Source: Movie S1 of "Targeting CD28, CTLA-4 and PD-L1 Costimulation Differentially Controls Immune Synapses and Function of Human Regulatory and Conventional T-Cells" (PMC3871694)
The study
The authors use live-cell microscopy of human T cell clones and blocking antibodies to ask how the costimulatory molecules CD28, CTLA-4 and PD-L1 affect the behaviour of effector T cells (Teff) and regulatory T cells when they meet antigen-presenting cells (APCs).

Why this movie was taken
It is the control condition for Teff, with no blocking antibody. Cells of an allo-specific human CD4+ CD28+ T cell clone, in their resting state (two weeks after last stimulation), were loaded with the calcium probe Fura-2 AM and added at 37°C to unstained APCs (human EBV-transformed B lymphoblastoid cells, the clone's allogeneic targets) in chambers coated with poly-L-lysine, which allows mild but free movement. Single panel, bright-field with fluorescence overlay. Fluorescent cells are Teff: green means low calcium (non-activated), red means raised calcium (activated). APCs are seen in bright-field only. One image every 15 s for about 25 min; the printed clock reads 00:00 to 25:15 (min:s). Scale not given.

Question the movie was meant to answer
How do Teff move, do they contact APCs and for how long, and does their calcium signal change?

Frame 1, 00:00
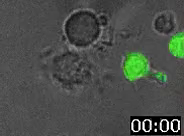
The system is a meeting between effector T cells and the allogeneic B cells they are specific for. A crawling T cell samples another cell's surface with its T cell receptor. When the receptor binds its target HLA-peptide complex, signalling through ZAP-70 and PLCγ1 is known to release calcium from the ER and then open Orai channels in the plasma membrane. Sustained calcium drives NFAT into the nucleus and helps arrest the cell, so that a synapse can form. CD28, CTLA-4 and PD-L1 tune this response, and because nothing is blocked here, the movie gives the baseline for contact, dwell time and calcium.

At the start, the T cells are still at rest. Both Fura-2-loaded Teff report low calcium, and the one fully in view touches no APC. It is already polarised, with a rounded body and a thin, knobbed tail, probably a uropod, pointing away from the large unlabelled cells. That would put its front toward them, though one frame cannot show direction of travel. Those cells, probably the APCs, are one large and round and one spread, granular and ragged, perhaps flattened or in poor health. The second Teff lies close to a small unlabelled cell of uncertain identity, without a calcium rise.

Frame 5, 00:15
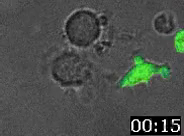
The free Teff is remodelling its cortex to probe its surroundings, still without a calcium rise. Within 15 s its rounded body flattens into a wedge, with a pointed extension opposite the tail and a separate knob on one flank. Changes this fast fit actin-driven protrusion, probably Rac and Arp2/3 at the tip, though the flank knob could equally be a pressure-driven bleb. The tail persists, thicker and shorter, consistent with a uropod held by RhoA and myosin II. The body has barely advanced, so this is a change of shape more than travel. The tip still reaches no APC, and Fura-2 still reports low calcium, so the remodelling needs no antigen-triggered calcium signal.

The second Teff shifts partly out of view, also with low calcium. The granular cell now has a firmer outline along one side, so it may be reshaping rather than deteriorating, although a focus change could look similar.

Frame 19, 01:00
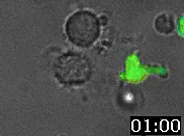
The free Teff is searching on the spot: it keeps replacing its front while its tail stays put. It stretches toward the granular cell, withdraws into a ball, then pushes a broad lobe out of one flank, all in 45 s. Rac-driven actin assembly probably competes between sites here, with actomyosin contraction rounding the body in between. The tail tip hardly moves, so it may be held by the poly-L-lysine coat. That weakens the earlier reading of a settled front facing the APCs.

Fura-2 still reports low calcium through the body. A thin high-ratio rim appears as the cell rounds, but fast movement between the two Fura-2 exposures could produce it.

A refractile unlabelled body has arrived beside the Teff, perhaps a cell settling from suspension; it lies out of focus, so contact is uncertain. The second Teff has moved along the small unlabelled cell and now lies beside it, without a clear calcium rise. The granular cell looks rounder and more sharply bounded.

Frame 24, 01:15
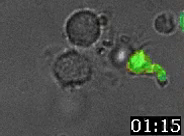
The free Teff is still searching without committing. In 15 s it withdraws most of its flank lobe and the small knob facing the granular cell, gathers into a compact wedge, and bends its tail into a hook. The tail tip has swung sideways, so my idea that the poly-L-lysine coat pins it now looks too strong. A loosely attached tail pulled round by actomyosin as the body turns fits better. A fine curved line off the top of the body may be a thin membrane process holding too little dye to show.

Fura-2 still reports low calcium through the cell body. The patchy higher-ratio rim again follows the moving edges, so it is weak evidence of signalling.

The refractile body, if it is the same one, has passed to the Teff's other side, more than a Teff body width away. It is probably drifting above the surface rather than crawling, and true contact remains unproven. The second Teff has pulled away from the small unlabelled cell, and its visible part shows no calcium rise, so that encounter was brief and apparently non-activating.

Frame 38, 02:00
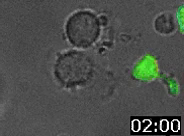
The free Teff is losing ground to the APCs: it cycles between contraction and extension while its whole body shifts toward its tail. It rounds up within 15 s, stretches into a long cylinder toward the granular cell, then pulls back into a broad triangle on a very thin neck. The new front probably fails to adhere, so actomyosin contraction pulls it back. The tail tip also moves outward while the APCs stay put, so the tail may be leading or loosely dragged by fluid flow, which makes "uropod" less certain.

Fura-2 reports a higher ratio in a crescent on the APC-facing side during rounding, but this fades within 15 s and the body ends uniformly low. With no APC touched, movement between the two exposures explains it better than TCR signalling.

The second Teff returns against the small unlabelled cell, still low in calcium, so that encounter is repeated rather than finished, as I had implied. A refractile body briefly passes near the round APC, supporting drift in suspension.

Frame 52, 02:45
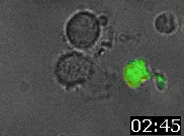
The free Teff now makes real headway toward the granular APC, in the order expected of amoeboid crawling. The body advances while the tail tip hardly moves, drawing the neck into a long strand by 02:30; within the next 15 s the tail shortens and its tip jumps forward. Actomyosin contraction and release of rear adhesions probably drive that last step. A tail that follows restores the uropod reading I had doubted, and the earlier retreat now looks like a temporary reversal.

The granular APC may reach out too: faint, shifting ridges in the gap resemble ruffles of a thin lamella, although a separate flattened cell is possible. The real gap may therefore be narrower than it looks, but contact is not resolved.

Fura-2 is uniformly low at 02:30, then reports a higher ratio along the APC-facing edge and lower lobe. This could be motion between exposures again; only persistence would suggest signalling. The second Teff leaves view by 02:15, ending its visible encounter without a calcium rise.

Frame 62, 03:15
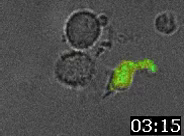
The Teff closes most of the gap to the granular APC by amoeboid crawling. Its body flattens, then stretches into a spindle and advances about half of its own width, while the tail first shortens at 03:00, then draws out again and swings around behind it. A thin, dye-poor process now projects from the front, running past the APC rather than clearly onto it. Actin assembly probably pushes this process out while myosin II retracts the rear. The ridges I assigned to the APC have gone from where the Teff front now lies, so they may instead have been the Teff's own thin lamella.

Fura-2 now reports a mixed, moderately higher ratio through the body and into the tail, lasting two time points. The strongest edge signal, beside a passing out-of-focus body at 03:00, does not last. A small calcium rise is therefore possible, either from an unresolved contact or as the spontaneous signalling known in migrating human T cells even without antigen (PMC5747518), but motion between exposures could still contribute. The APC shows no clear response, and firm contact is not established.

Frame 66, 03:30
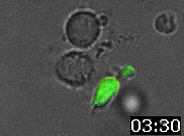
The Teff is now in fast, directed crawling, but its path takes it alongside the granular APC rather than onto it. In 15 s the body becomes a smooth spindle and moves roughly its own width along the line of the dye-poor front process, so that process probably marked the new leading edge, with cytoplasm now flowing in behind it. The tail knob follows by a similar distance, joined at most by a neck too thin to show dye. This fits myosin II contraction and rear release almost in step with the advance, and supports the uropod reading.

Fura-2 again reports low calcium through the body and most of the tail. The mixed signal at 03:15 was therefore brief, whether a small fluctuation or motion between exposures, and not sustained TCR signalling. The thin higher-ratio rim lies mainly along the trailing edge, as motion would produce. The APC outline sharpens, but a narrow gap seems to remain. Another out-of-focus body lies beside the Teff without a calcium response.

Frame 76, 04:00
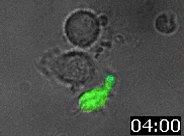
The Teff is still crawling, and it steers around the granular APC rather than stopping. It first retracts its rear, with the tail knob leaping up to the rounding body by 03:45, then re-extends along a new axis that curves under the APC while the knob trails on a short stalk. Myosin II contraction probably pulls in the rear before actin assembly pushes out the new front. Fine dye-poor processes around the body may be filopodia or retraction fibres.

The APC is active too: a ruffled, thin lamella spreads from the side away from the Teff, and small knobs appear on the side near it. This weakens my early idea of poor health, although a second thin cell underneath could look similar. The lamella gives no sign that the APC is reaching for the Teff.

Only a narrow gap remains, and contact is unresolved. Fura-2 reports a higher-ratio lower rim as the Teff rounds, then low calcium throughout, so proximity has not triggered sustained signalling.

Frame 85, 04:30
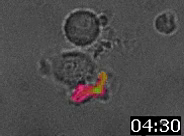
The Teff has now probably been triggered through its TCR, as its edge closes against the granular APC and its calcium rises. By 04:15 Fura-2 reports high calcium around the whole body, with only the centre still low. By 04:30 the front half is uniformly high, the tail intermediate, and one low patch remains at the tail base. Unlike the earlier edge signals, this rise is broad, strong and still building after 15 s, so motion alone no longer explains it. ER release followed by Orai entry would fit, though a spontaneous transient is possible until it proves sustained. The low patch may be a thick region or dye trapped in organelles.

Contact and rise appear within the same 15 s, so their order is unresolved. The Teff has not stopped: its front slides along the APC's margin, the tail follows, and a dye-poor lobe shows at the rear. The APC's far-side lamella has shrunk to a small knob, with no clear link to the contact.

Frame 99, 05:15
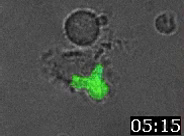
The Teff's calcium rise proves to be a transient: the cell restores resting calcium within 45 s while staying against the granular APC. Fura-2 reports recovery first around the tail base and at the tail tip by 04:45, then in the front lobe, which is intermediate at 05:00 and low by 05:15. SERCA and plasma-membrane pumps probably clear the calcium as store release ends, with too little Orai entry to hold a plateau. The late recovery of the front could mean that signalling lasted longest near the APC, though a thin lobe can also read differently from the thick body.

My reading of probable TCR triggering is therefore weaker. A brief or weak TCR signal, the first spike of an oscillation, or a spontaneous transient all remain possible.

The Teff has also stopped advancing. Its front pulls back slightly and tucks against the APC, its tail stays extended along another side, and its cytoplasm gathers into a bulge at the bend between them. The APC loses contrast and its far edge looks broader, so it is probably flattening, unless focus has shifted.

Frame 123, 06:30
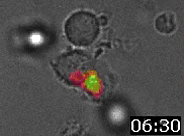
The Teff now signals again and, this time, stays activated while held against the granular APC. Fura-2 switches within 15 s from uniformly low to high at 05:30, and more than half of the cell still reads high through 06:30, with the strongest reading at 06:15. That is longer than the first transient. Repeated or continued TCR engagement is now the likeliest cause, probably with ER release followed by Orai entry; the first rise may have been the opening spike. A slow spontaneous oscillation is not excluded.

The lobe overlapping the APC's margin is among the highest parts throughout, while the body centre stays intermediate or low. That could reflect entry near the contact, but thin regions may also read higher than the thick, perhaps nuclear, centre.

The Teff has stopped migrating: its upper arm shortens, its body compacts, and its APC-side lobe narrows, then broadens, consistent with a forming synapse. The APC draws in its ragged far edge and gains a firmer outline there. At the same time a thin, dye-poor lamella becomes visible beyond the Teff's free side from 05:45, apparently continuous with the APC's outline. The APC may therefore be shifting toward the Teff and spreading beneath it, though the lamella could be the Teff's own.

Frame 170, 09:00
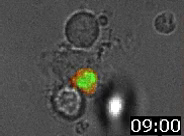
The Teff now signals in repeated calcium spikes while it stays put against the granular APC, so the activation I described at 06:30 was a long burst, not a plateau. Fura-2 reports a partial fall at 06:45, a high ratio through nearly the whole cell again at 07:00, decline at 07:15, and uniformly low calcium at 07:30 and 07:45. After a slight rise at 08:00, a high rim and APC-side tip appear at 08:30, fall back to low or intermediate at 08:45, and partly return at 09:00. Several swings take a single 15 s step, so faster cycling may be missed. Renewed ER release and Orai entry, alternating with SERCA and plasma-membrane pumping, probably drive these cycles. Repetition during more than four minutes of contact favours intermittent TCR signalling, though spontaneous oscillation remains possible.

The Teff draws its separate lobe into one compact body with a short tip toward the APC, as an arrested cell would. The APC loses its firm outline and probably spreads thin, while the lamella beyond the Teff's free side persists.

Another unlabelled cell, probably the ragged one nearby, looks rounder by 08:30, when a gap still separates it from the Teff, and touches the Teff by 08:45. The 08:30 rise began before it arrived, so it probably did not start that spike; the 09:00 rise follows contact and could owe something to it.

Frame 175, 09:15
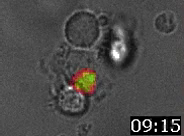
The Teff raises its calcium further, continuing the recovery of signal that began at 09:00 after the 08:45 dip. Within 15 s Fura-2 shifts from a partly high rim to high around most of the rim and at the APC-side tip, and the centre moves from low toward intermediate. The body barely moves, so motion between exposures is a poor explanation. Renewed ER release with Orai entry would fit. The ratio is highest at the tip between the two neighbours and lowest on the free side, which would suit entry near the contacts, but a thin tip may also read higher than the thick, nuclear region.

The second unlabelled cell now presses close along the Teff's lower side, looking more granular and ragged along its far edge, with a bright spot where it meets the Teff's tip. If it is an APC, the Teff may be reading two targets at once, and this second contact could have helped renew the rise; continued cycling from the granular APC alone is equally possible. The granular APC remains thin and spread, its irregular border reaching toward the newcomer.

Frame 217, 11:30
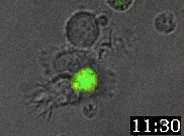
The Teff keeps returning to high calcium for another two minutes, then drops to near rest while still against both neighbours. Fura-2 reports a high rim at 09:30, at 10:00 to 10:15 and at 10:45 to 11:15. Between these the ratio falls mostly to intermediate at 09:45, and more deeply at 10:30, when no part stays high; it is almost uniformly low at 11:30. This is the longest active episode so far, but it is a train of spikes rather than one sustained rise. SERCA and plasma-membrane pumps probably outpace Orai entry at each dip and again at the end. Since the Teff neither detached nor moved off, negative feedback on signalling is likelier than loss of contact. A trace of higher ratio remains on the side facing the unlabelled cells, perhaps residual entry there.

The second unlabelled cell changes most: it sprouts spikes on its far side by 10:00 and, by 11:30, stretches away from the Teff with finger-like processes, its near end still touching. Actin assembly probably drives this; whether its pull weakened the contact is a guess.

Another dye-loaded cell, probably a Teff and perhaps the one that left, arrives by 10:00 with low calcium, away from the contact.

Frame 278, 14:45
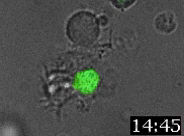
The Teff rests for at least 90 s, then fires a train of very brief calcium pulses while still against its neighbours. Fura-2 reports low calcium from 11:45 to 13:15, then alternates from image to image: intermediate at 13:30, low at 13:45, intermediate to high at 14:00, low at 14:15, up again at 14:30, low at 14:45. Each pulse therefore lasts less than 30 s, and the sampling may hide others. In mouse T cells conjugated to APCs, calcium oscillates about every 28 s (PMC7084896), so fast feedback between Orai entry, potassium channels and pumps is a plausible cause here. The other dye-loaded cell shifts with the Teff at 13:30 but stays low at 14:00 and 14:30, so a shared measurement error is unlikely to explain the whole train.

During the quiet phase, the Teff elongates toward the second unlabelled cell. That cell draws in its fingers and rounds up by 13:00, before the first pulse is visible, then spikes again and becomes ragged by 14:45 as the Teff compacts and loses its small tip. A firmer contact may have renewed TCR signalling, which would support my two-target idea, but intrinsic cycling could coincide. The granular APC stays thin.

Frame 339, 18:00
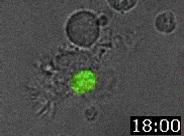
The Teff fires one more brief pulse, then a longer calcium rise, and resets again, still arrested beside its two neighbours. Fura-2 reports an intermediate to high ratio at 15:30 between low readings at 15:15 and 15:45. The ratio then climbs from 16:00, stays raised in the whole body from 16:15 to 17:00 with a peak at 16:45, is mostly low by 17:15 and at rest by 17:45. A faint rise at 18:00 is too small to call a new spike. The 16:45 peak is stronger than those at 14:00 and 14:30 but weaker than those before 11:30, so store emptying or falling TCR drive, if present, is not steadily progressive.

The ratio is lowest on the granular APC's side and highest on the opposite side in these rises, as it already was at 14:00 and 14:30. A pattern that repeats while the second unlabelled cell changes shape does not point to a new local trigger, and may be optical. That cell stays ragged and spiky through the rise, then flattens and splays its fingers, which weakens my idea that its rounding renews signalling.

The dye-poor margin on the Teff's free side is clearer at 16:45, though whether it is the Teff's own lamella or a cell spread beneath it remains open. The Teff rounds up and shifts only slightly, so calcium recovery has not yet restored migration.

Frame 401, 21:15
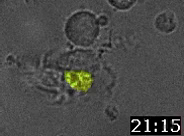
The Teff completes one strong calcium spike and fires a second, still arrested between its two neighbours. Fura-2 reports low calcium at 18:30, a climb over 45 s to a high ratio through almost the whole body at 19:30, intermediate values at 19:45 and 20:00, and mostly low calcium from 20:15 to 20:45. At 21:00 the ratio is high through most of the body again, having jumped in a single 15 s step, and by 21:15 it has fallen to intermediate. Both spikes are stronger than any between 13:30 and 17:00, which argues against a progressive loss of store calcium or TCR drive. The slow first climb and the abrupt second one probably reflect feedback among IP3 receptors, Orai entry and pumps under continuing stimulation, with no fixed rhythm.

The rise again spares the granular APC's side most, as in the earlier rises, so the gradient is weak evidence for a local trigger. The second unlabelled cell gathers its fingers into a firmer body by 20:00, as the first spike fades, and turns ragged again by 21:15. From 20:00 the Teff's edge flattens along the granular APC, consistent with a broader, tighter contact, while the cell creeps about a sixth of its diameter toward the second cell. The thin margin on its free side becomes clearer, its owner still uncertain.

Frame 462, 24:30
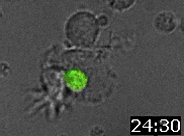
The Teff fires one more strong calcium spike and resets, still arrested after about 20 min beside the granular APC. Fura-2 reports low calcium from 21:30 to 22:30, deepest at 22:15, then a climb to a high ratio at 23:15. It is mostly low at 23:30, intermediate again at 23:45, and near rest from 24:00. The last three strong peaks, at 19:30, 21:00 and 23:15, lie 1.5 and 2.25 min apart, so signalling follows no fixed rhythm at this sampling; irregular TCR triggering, or feedback that sometimes fails to build, fits.

At 23:15 the ratio is again lowest on the granular APC's side and highest opposite it. The second unlabelled cell stretches away from the Teff, firms by 22:45, puts out fingers by 23:15 and ends splayed but still touching. Its firming precedes this rise, but contact alone is not enough, since calcium was lowest while they touched. The Teff ends round, having crept slightly further toward that cell. The dye-poor margin stays broad, so a cell spread beneath it, perhaps the granular APC, now seems likelier than its own lamella.

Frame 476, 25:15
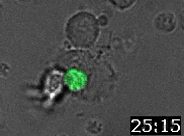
The Teff ends the movie at resting calcium but still arrested, so recovery from a spike has again not released it from its neighbours. Fura-2 reports low calcium throughout the body, slightly lower than at 24:30 apart from a small wobble at 25:00, as pumps probably finish clearing the last spike. The cell stays round and in place, about 21 min after it first met the granular APC. Adhesion, probably through LFA-1 and ICAM-1, may hold it between spikes.

The second unlabelled cell gathers most of its splayed fingers into a compact, refractile body by 25:00, probably by actomyosin contraction, keeping a few processes on its far side and its contact with the Teff. No rise follows within about 30 s, so its firming is not a dependable trigger, though the movie ends too soon to exclude a delayed response. The thin margin fades but remains continuous with the granular APC, which supports a spread APC beneath the Teff.

Overall, this unblocked Teff shows prolonged contact with intermittent calcium spikes; one cell cannot show what CD28, CTLA-4 or PD-L1 contributes.

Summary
A T cell crawls by pushing actin at its front and contracting myosin at its rear. When its receptor binds target HLA-peptide, store release and Orai entry are known to raise calcium, which favours arrest. Here one Teff searched with mostly low calcium until about 02:30, advanced toward the granular APC, then slid along its margin. At 04:15–04:30, as its edge closed on the APC, calcium rose broadly, then recovered by 05:15 as the Teff stopped.

The Teff then stayed and signalled in bursts. High calcium returned at 05:30 and recurred through 07:00. A longer train ran from 08:30 to 11:15, with dips at 08:45, 09:45 and 10:30. After a rest from 11:45 to 13:15 came brief pulses at 13:30, 14:00, 14:30 and 15:30, a longer rise at 16:15–17:00, and strong spikes at 19:30, 21:00 and 23:15. The Teff rounded up, while a thin lamella, probably the APC's, showed beyond its free side from about 05:45. A second unlabelled cell touched it from about 08:45. At 25:15 the Teff was at rest but still arrested.

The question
The movie answers partly. The Teff first reshapes and crawls with a trailing tail (00:00–04:00), covering about two body diameters in the last minute. It meets the granular APC at about 04:15 and remains beside it until 25:15, 21 min; the true duration is longer than the movie. In the last ten minutes it creeps less than half a diameter. Its calcium does change: mostly low before contact, apart from small mixed signals (03:00–03:15), then repeated spikes between rests. About half of the images after contact show mostly low calcium and about a third a clearly high ratio. Contact and first rise share one interval, so their order is unresolved, as is a true synapse. One Teff was followed through contact, and this movie alone cannot show what CD28, CTLA-4 or PD-L1 contributes.

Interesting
1. The Teff stays arrested through complete calcium recoveries (05:15, 11:45–13:15, 21:30–22:30, 25:15). Adhesion, probably LFA-1 with ICAM-1, may hold it once signalling has begun. The observation is firm, the mechanism a guess. Test: block LFA-1, or chelate calcium, after contact.

2. Calcium spikes irregularly rather than holding a plateau, and some pulses last less than 30 s. Mouse T cells conjugated to APCs oscillate about every 28 s (PMC7084896), so imaging every 15 s may miss or merge pulses. Single Teff in the companion CD28-blocked movies show no such pulses, which argues against simple measurement noise, although display settings may differ. Intermittent TCR triggering or feedback between stores, Orai and pumps could be the cause. In a T cell line, one calcium round was too little for NFAT activity but a repeat sufficed (PMC9942117), so bursts might add up. I am confident of the spikes, not the cause. Test: image calcium every 1–2 s with NFAT-GFP, block HLA class II mid-contact, and use non-allogeneic APCs to check for spontaneous spiking.

3. The second unlabelled cell repeatedly gathers and splays its processes while touching the Teff. Unlabelled cells in a companion movie wave similar fingers, so it is probably another APC. Its firming precedes some rises (13:00, 22:45) but not at 25:00, and the ratio gradient within the Teff repeats whatever that cell does, so a local trigger is unproven. Confidence is low. Test: label it for identity and viability, score many pairs, and inhibit actin in that cell only.

